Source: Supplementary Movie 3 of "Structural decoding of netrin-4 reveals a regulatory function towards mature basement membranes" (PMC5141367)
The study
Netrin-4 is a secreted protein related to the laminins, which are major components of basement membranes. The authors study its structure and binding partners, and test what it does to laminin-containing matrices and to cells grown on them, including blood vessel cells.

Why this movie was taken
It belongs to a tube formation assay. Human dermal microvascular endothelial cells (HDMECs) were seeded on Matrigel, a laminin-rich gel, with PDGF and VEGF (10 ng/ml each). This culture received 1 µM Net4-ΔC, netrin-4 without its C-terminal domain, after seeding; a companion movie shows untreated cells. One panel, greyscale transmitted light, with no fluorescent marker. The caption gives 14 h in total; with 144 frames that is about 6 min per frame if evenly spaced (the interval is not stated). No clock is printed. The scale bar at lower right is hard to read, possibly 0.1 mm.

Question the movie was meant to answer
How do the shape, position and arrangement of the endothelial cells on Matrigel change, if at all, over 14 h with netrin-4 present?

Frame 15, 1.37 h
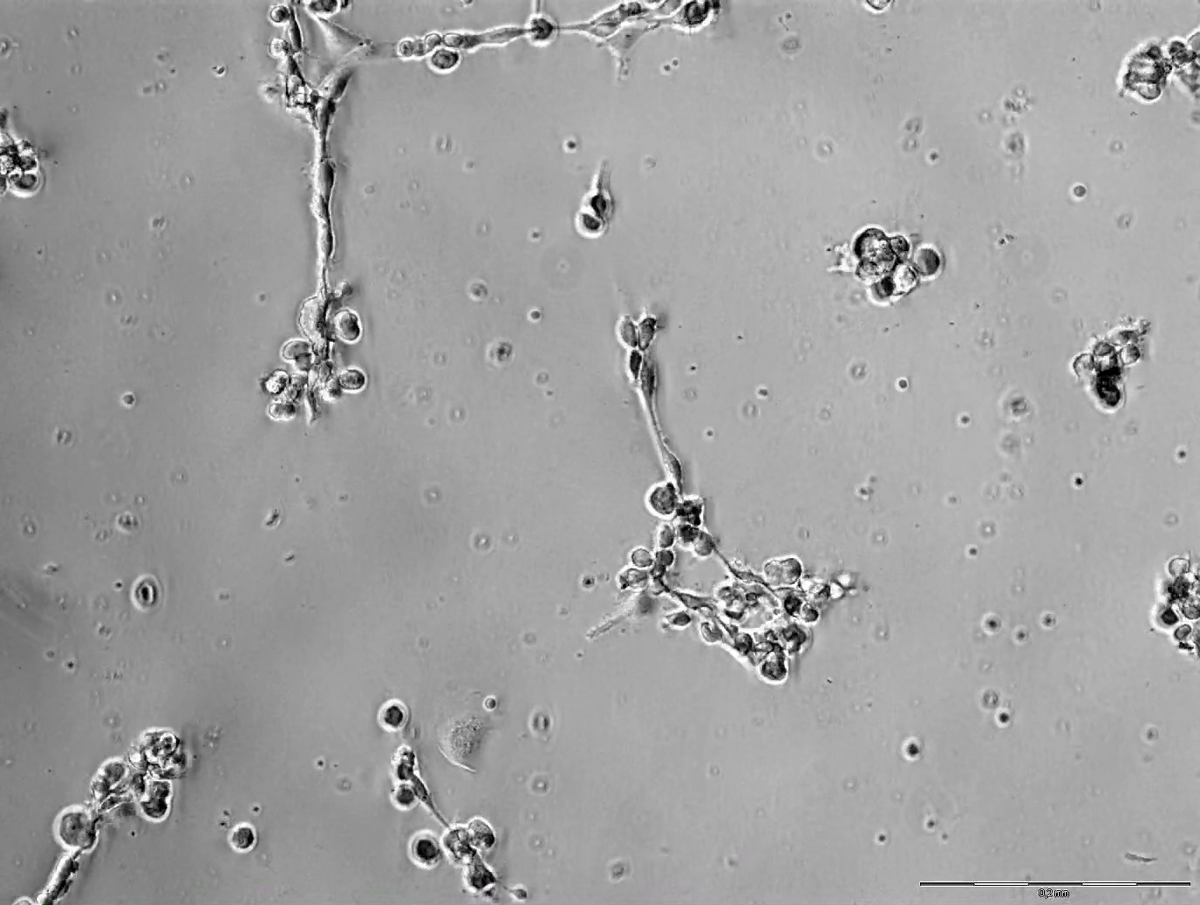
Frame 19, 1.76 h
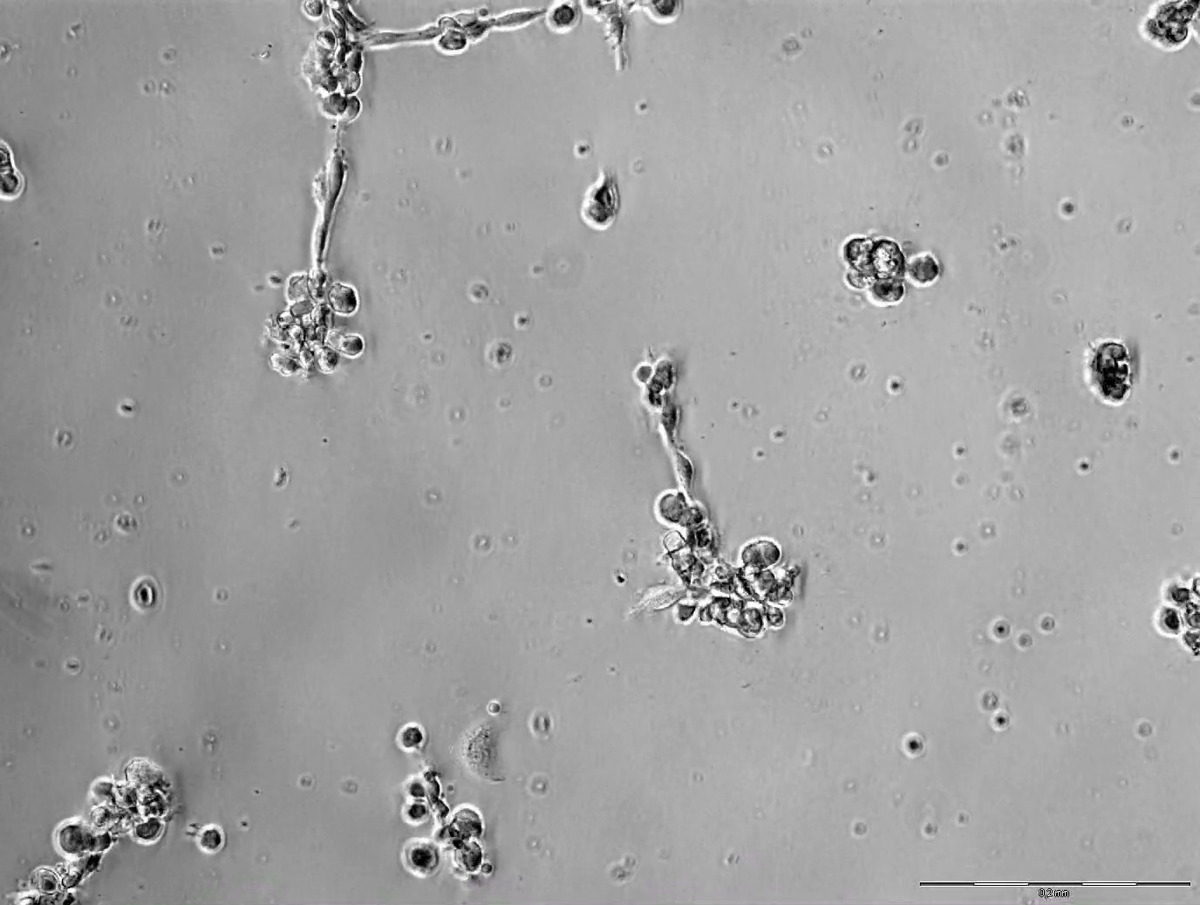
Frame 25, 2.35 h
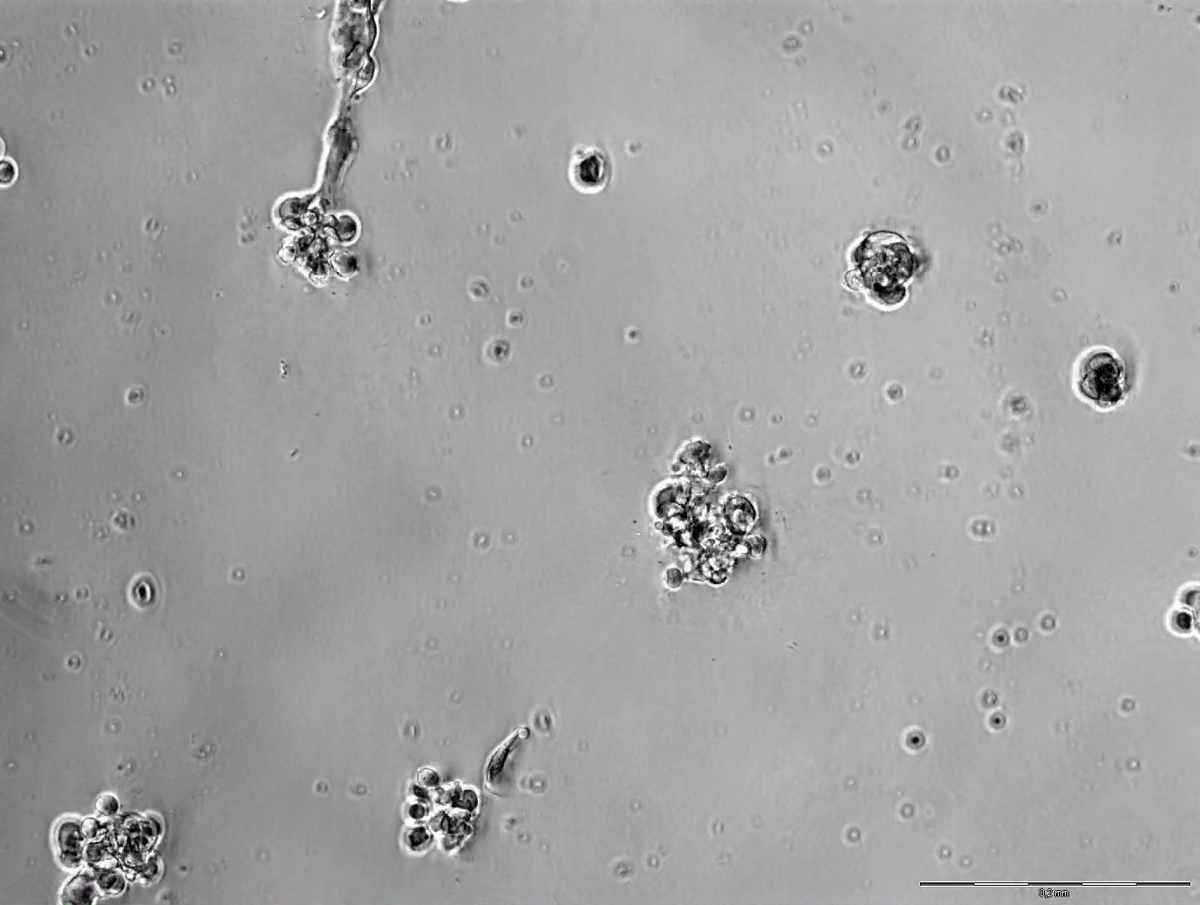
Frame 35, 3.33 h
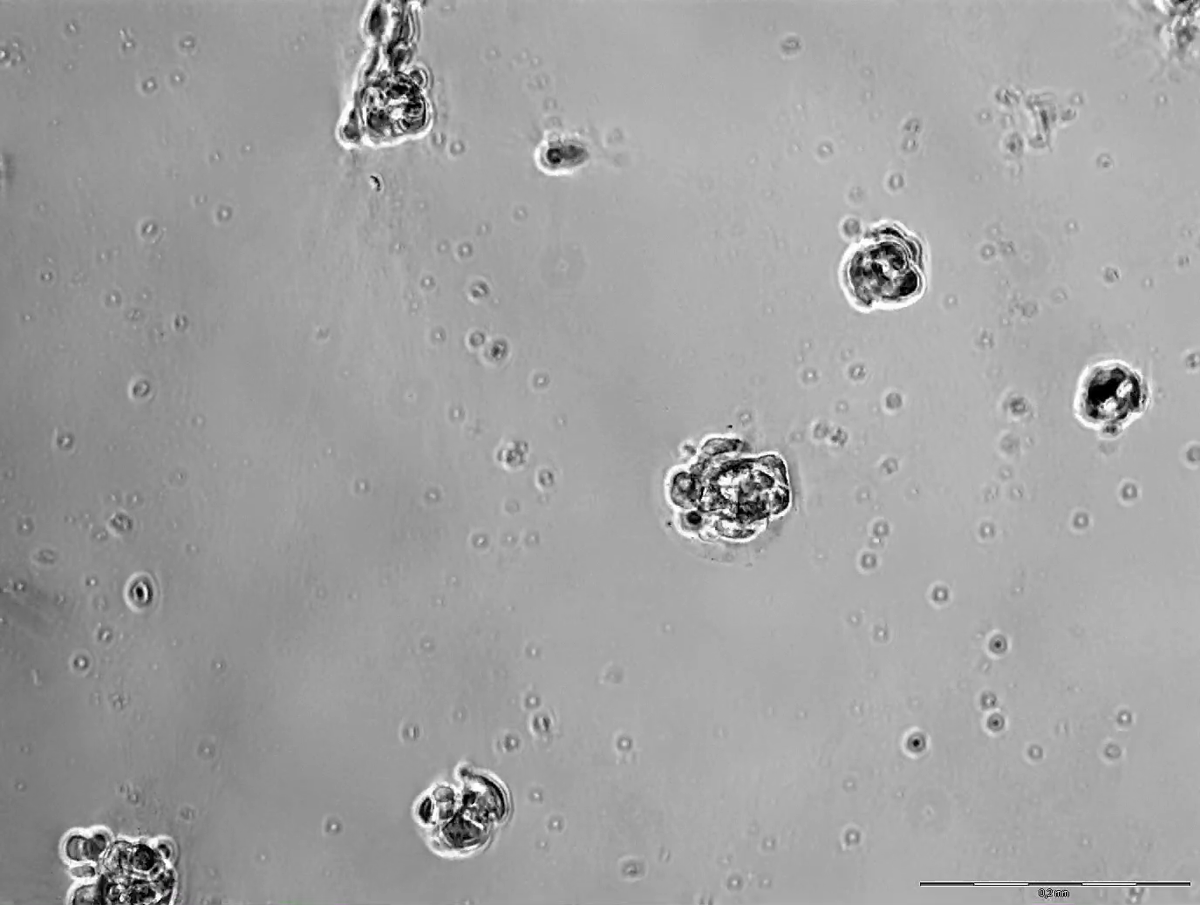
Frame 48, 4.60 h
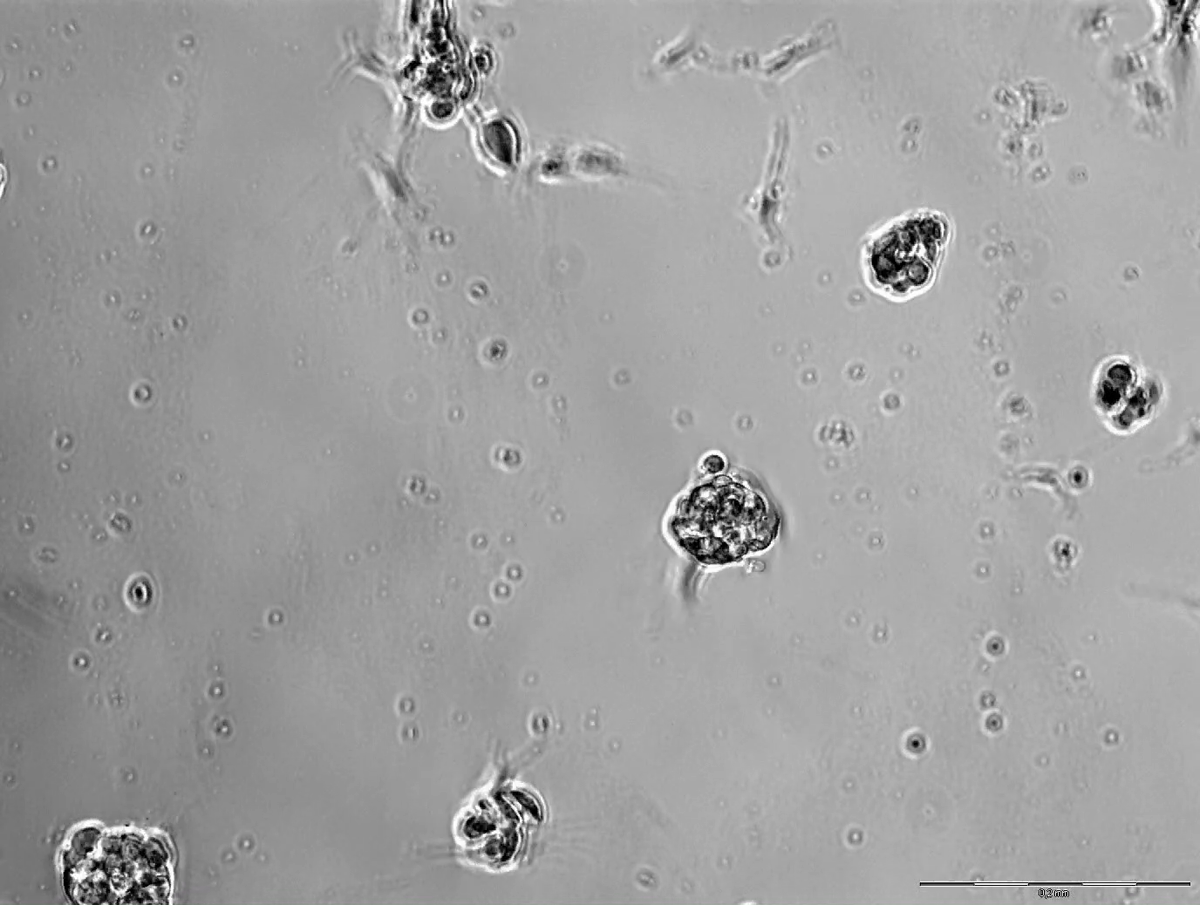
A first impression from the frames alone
Network collapse is followed by escape of spindle-shaped cells, a two-phase response that weak anchorage alone does not predict. Seen: meshes close by about 1.8 h and cords are reeled into compact aggregates by about 3.3 h. From about 3.7 h elongated cells leave and crawl until 14 h without rebuilding a mesh. The earlier notes report no such collapse-and-scatter in the untreated field. Inference: if Net4-ΔC simply removed matrix anchorage, cells should stay rounded and clumped. Renewed traction implies a second process, such as new matrix deposition, integrin switching, local proteolysis, loss of active protein, or contact with a stiffer layer.

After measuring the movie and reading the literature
Clumped vessel cells later crawl out again
In one netrin-4-treated culture, blood vessel cells on a laminin-rich gel made a short-lived network, pulled it into tight clumps by about 5 h, and then some flat elongated cells crawled out of clumps that themselves persisted, although the paper says the cells stayed clustered.

What could not be tested comes first. There is one treated movie, no depth imaging, no washout and no matrix block, so neither replication nor cause is established.

Within that movie the two phases are real. Seeded cells join into cords and small meshes; the central mesh closes by about frame 19, and by frames 31-33 mainly rounded aggregates remain, with one retracting cord. From frames 35-53 elongated cells emerge. I saw a cell leave 3 of 6 aggregates in view; two more gained attached flat cells or processes, and one small aggregate stayed compact. Flat area rises from about 2% to 13% of the field. Raised area stays near 5%, which counts against any idea that the clumps dissolve; immigration and division probably add cells. The untreated movie runs the other way: spread cells condense into cords that slowly decline without scatter. Drift and focus do not explain the result.

The hours need correcting. Supplementary Fig. 8c uses this field, and its 1, 5, 7 and 14 h panels match about frames 7, 31-32, 43 and 84-85, that is about 10 min per frame and about 24 h in all, if the labels are right. Escape then starts near 6 h. The untreated movie's clock could not be checked, because that figure shows another untreated field.

The interpretation is half supported. Lasting total loss of anchorage is ruled out for the cells that spread and crawl, one of which appears to divide. But renewed traction is not required: reeling in cords already needs contractile cells with some hold, and a flat cell was present early. My preferred, untested account (about 35%) is that cells gather on weakened gel and some later meet another adhesive layer. The flat cells' soft focus fits; the lack of visible gel movement gives it no help. New matrix, ordinary clump outgrowth and fading protein remain open; the paper's collagen spheroids sprout normally with netrin-4.

The text says cells remained clustered and the caption says no interconnections formed. For this field, the movie and Fig. 8c contradict both. The scatter is therefore published as pictures but not described in any passage I read. Treated HUVEC and lymphatic stills seem to show spread cells; several other treated panels show mainly clumps. What remains new is the described order and timing. Supplementary Fig. 11c and Fig. 3f were not viewed.

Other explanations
All causes untested. 1) Own matrix or integrin switching (about 25%). For: delay of hours. Against: Net4 blocks laminin/collagen IV assembly on Schwann cells in the paper; no marker here.
2) Ordinary outgrowth of endothelial clumps in growth factors (about 25%). For: the paper's spheroids sprout in collagen I equally with and without Net4-ΔC; aggregates here persist while shedding cells, as spheroids do. Against: untreated nodes and end-knobs do not scatter to frame 144, a weak test because they are not isolated compact spheroids.
3) Net4 depletion (about 10%). For: timing. Against: no network returns, though free cells are sparser than at seeding.
4) Local proteolysis (about 5%): no direct evidence.
5) Flat cells only from outside the field: rejected as sole source (3 in-field aggregates release cells), but its share was not measured.
6) Focus or drift artefact: rejected.
7) A field- or batch-specific effect (density, gel thickness, pre-clumped cells at frame 1): cannot be excluded with one treated movie.

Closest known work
Nearest, opened: PMC5141367 itself (figures 17, 24, 30, 34, 35). Same: collapse/aggregation is reported, and the scatter is pictured in Fig. S8c; Fig. 6c is the same general kind of outgrowth, from spheroids in collagen I. Left as new: only the explicit description of order, timing and persistence of cell exit, contrary to 'remained clustered', and the roughly 24 h clock. PMC3909532 (opened by passages): notes netrin-4 inhibits endothelial networks on Matrigel and studies smooth muscle cells; passages read show no clump-then-scatter. Not opened, abstract openings only: PMC4390284 (netrin-4 and HUVEC tubes); PMC12798988 (netrin-like laminin fragment reduces epithelial migration). Five searches surfaced no two-phase report; this is limited coverage.

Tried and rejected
Texture-area segmentation could not separate debris from spindle cells and was replaced by halo-based classes. A first debris-tracking script returned nothing and was rewritten. Wholesale dragging of the gel was looked for and not found: most trackable particles are static, the few movers incoherent; a thin layer could still move. Not measured: single-cell speeds, full lineages, immigration share, depth. The figure-to-frame match was by eye because figure pixels were not available to scripts.

